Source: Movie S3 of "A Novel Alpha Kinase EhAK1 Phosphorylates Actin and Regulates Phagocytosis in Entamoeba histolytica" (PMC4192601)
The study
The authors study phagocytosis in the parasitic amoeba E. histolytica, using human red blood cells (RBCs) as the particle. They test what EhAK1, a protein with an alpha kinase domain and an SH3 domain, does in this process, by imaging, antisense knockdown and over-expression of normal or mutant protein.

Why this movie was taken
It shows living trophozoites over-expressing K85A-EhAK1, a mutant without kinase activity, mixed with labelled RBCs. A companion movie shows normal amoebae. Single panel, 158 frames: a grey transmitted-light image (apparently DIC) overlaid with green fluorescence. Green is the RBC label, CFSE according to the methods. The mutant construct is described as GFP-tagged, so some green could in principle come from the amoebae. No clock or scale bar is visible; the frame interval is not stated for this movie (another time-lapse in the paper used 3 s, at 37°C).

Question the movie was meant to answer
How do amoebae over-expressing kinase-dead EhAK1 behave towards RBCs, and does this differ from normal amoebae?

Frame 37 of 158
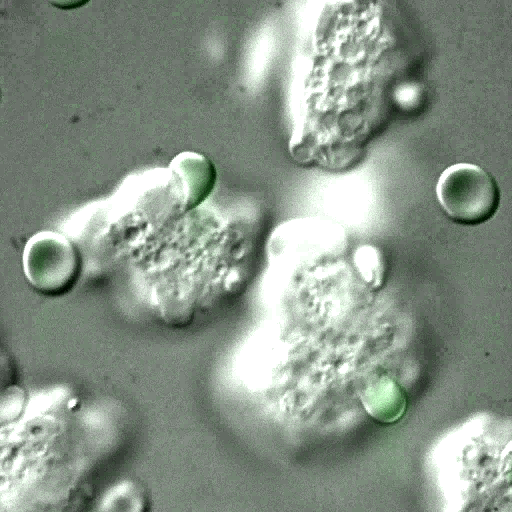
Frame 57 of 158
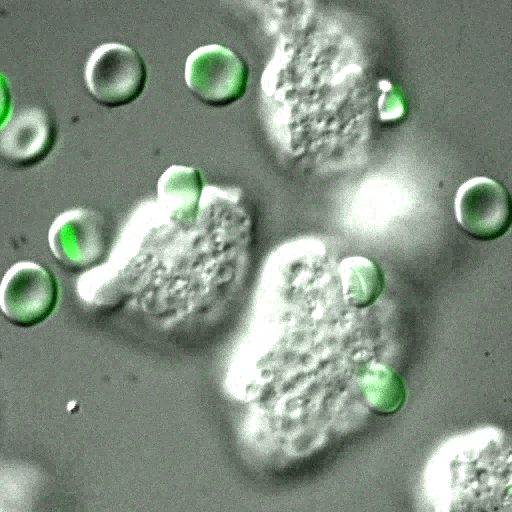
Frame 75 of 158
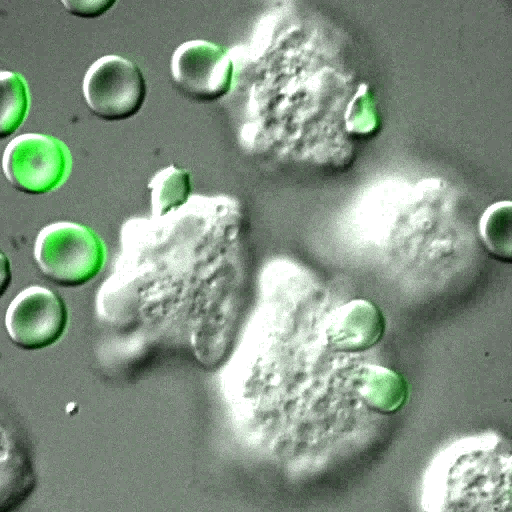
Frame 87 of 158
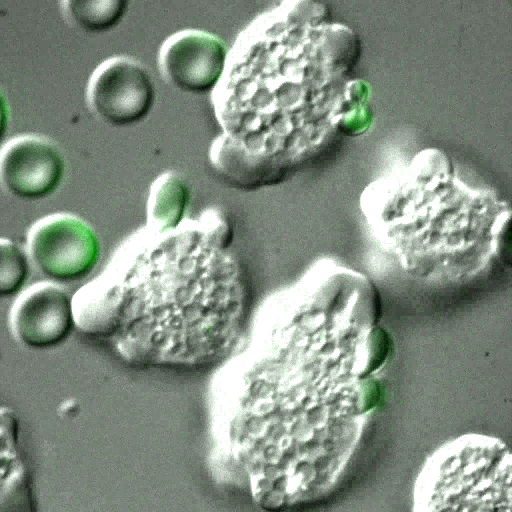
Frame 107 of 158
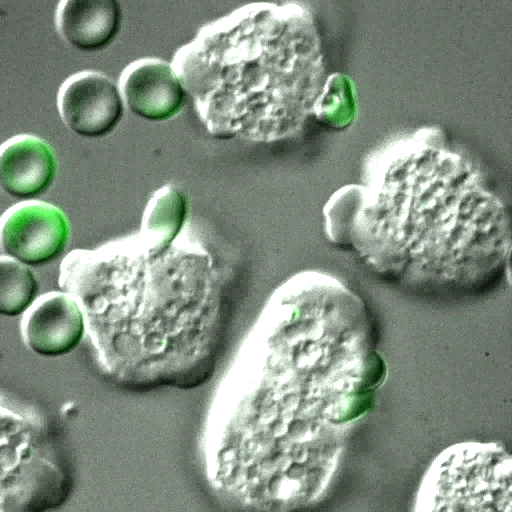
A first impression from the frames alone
Two separately attached prey are brought together at one place on the amoeba surface. Frames: the two prey are about two red-cell diameters apart, centre to centre, at 37-41. The gap narrows through 57, 68, 72, 75 and 77. They touch by 81, stay paired to the end, and open slightly from 149. The notes follow each prey's shape but not this steady approach. Known: E. histolytica moves cross-linked surface receptors into a cap at its rear. Inference: with cup closure failing, bound red cells may be carried by cortical flow like capped receptors. Shortening of the membrane between them or rotation of the body could look the same.

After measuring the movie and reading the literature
Two stuck red cells pulled together, then released
On one amoeba with a disabled kinase, two half-held red blood cells were drawn together as the visible edge between them shortened, stayed in apparent contact for about 65 frames, and then moved apart again; nothing shows that the amoeba gathers prey as a rule.

First, the limits. This is one event on one amoeba. A second amoeba in the movie, with a held red cell on one side and a touching one on the other, shows no convergence: its two prey go from about 168 to 218 px apart. The needed tests of cause, namely 3D imaging, labelled lectin and myosin inhibition, cannot be run on this file. An automatic outline failed throughout the approach.

What is seen is clear. The lower amoeba holds two red cells on one flank. Their centres are 112 px apart at frame 39, about 1.8 red-cell widths, 49 px at frame 81 and 35-40 px from 99 to 135. The first reader called the approach steady; it is a burst, at 2.65 px per frame over frames 60-81 with little change before or after. The gap reopens to 73 px by frame 153.

Frame jumps lie outside the interval, and drift cannot change a distance within one frame. The two cells are similarly sharp at 51-75, while the gap falls from 106 to 67 px, but less so at 78. They then abut with a sharp boundary and deform. That favours contact over overlap, though one focal plane cannot exclude some rotation.

On hand-traced outlines, the arc between the cells falls from 0.18 to 0.06 of the perimeter while the body ends no smaller. The other arcs wander by about 0.05, so the loss exceeds the noise. Automatic outlines confirm the end value at 116-122, not the fall.

Capping-like flow fits poorly. Capping in this species ends at the rear; this pair stays mid-flank and later parts. Surface beads on detached Dictyostelium do not follow cortical flow. I infer instead that the retracting upper lobe and two stalled cups shortened the surface locally. The upper cell moves down about as far as the upper edge of the body, and both partings on this amoeba coincide with local swelling. Against a simple version, the pair stays closed when the lobe re-extends, so contact or a shared cup must be added.

Normal amoebae also bring two red cells together, though squeezed between two bodies, so nothing ties the event to loss of kinase activity. The paper reports attachment with defective uptake and pictures grouped red cells on fixed K85A amoebae and a T107A-actin amoeba. The live approach and its reversal, in one amoeba, are what is left as new: a small addition with a probably ordinary cause.

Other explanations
1. Capping-like carriage of bound prey by cortical flow (12%). For: selective arc loss, hand-traced; lectin capping to the uropod is documented. Against: the pair stays mid-flank (top to B 0.14-0.22, C to bottom 0.20-0.24 of perimeter at 84-120) and later lies near the upper edge; it reopens; prey on the upper amoeba do not converge; surface beads on detached Dictyostelium do not follow cortical flow. Not run: myosin inhibition, labelled lectin and 3D, which need new experiments.
2. Whole-body scaling as sole cause (under 5%). Against: arc over longest dimension falls from 0.49 to 0.15 while the body becomes longer at 96.
3. Rotation or overlap in projection (20%). For: B starts out of focus, sharpness diverges at 78, focus shifts at 84-93, and there is one focal plane. Against: both are similarly sharp while the gap falls from 106 to 67 px at 51-75; the cells abut with a clear boundary and C is squared off at 80-84.
4. Red cell-red cell stickiness (5% as cause of approach). Cannot act across a 106 px gap, but may hold the pair after contact.

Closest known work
Nearest: PMC4192601 (source; opened). Same cells; fixed images of RBCs grouped on K85A amoebae. New here: the live approach, its timing and its reversal, in one amoeba.
PMC3071361 (opened in passages): surface receptors including the Gal/GalNAc lectin cap to the uropod in E. histolytica. Differs: molecular ligands, a rear destination and shedding.
PMC12849310 (opened in passages): detached Dictyostelium; actomyosin flows rearward but surface beads show no net displacement. Counts against flow carriage.
PMC3770602 (opened in passages): Dictyostelium; a surface marker is not swept rearward, while lateral projections move back along the cell.
PMC4066688 (opened in passages): live erythrophagocytosis in Entamoeba; the passages returned describe an opsonisation-like event, not convergence.
PMC4672914 (EhAK1 follow-up; not opened, abstract opening).

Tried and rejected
Automatic outlines failed during the approach. Free-cell drift templates disagreed. Whole-body scaling rejected. A steady approach rejected: a burst at 60-81. No rear destination found. A second prey-bearing amoeba did not repeat it. Of six searches, the uropod and receptor-capping ones gave the capping paper; no title or abstract opening returned described attached prey converging on an amoeba.

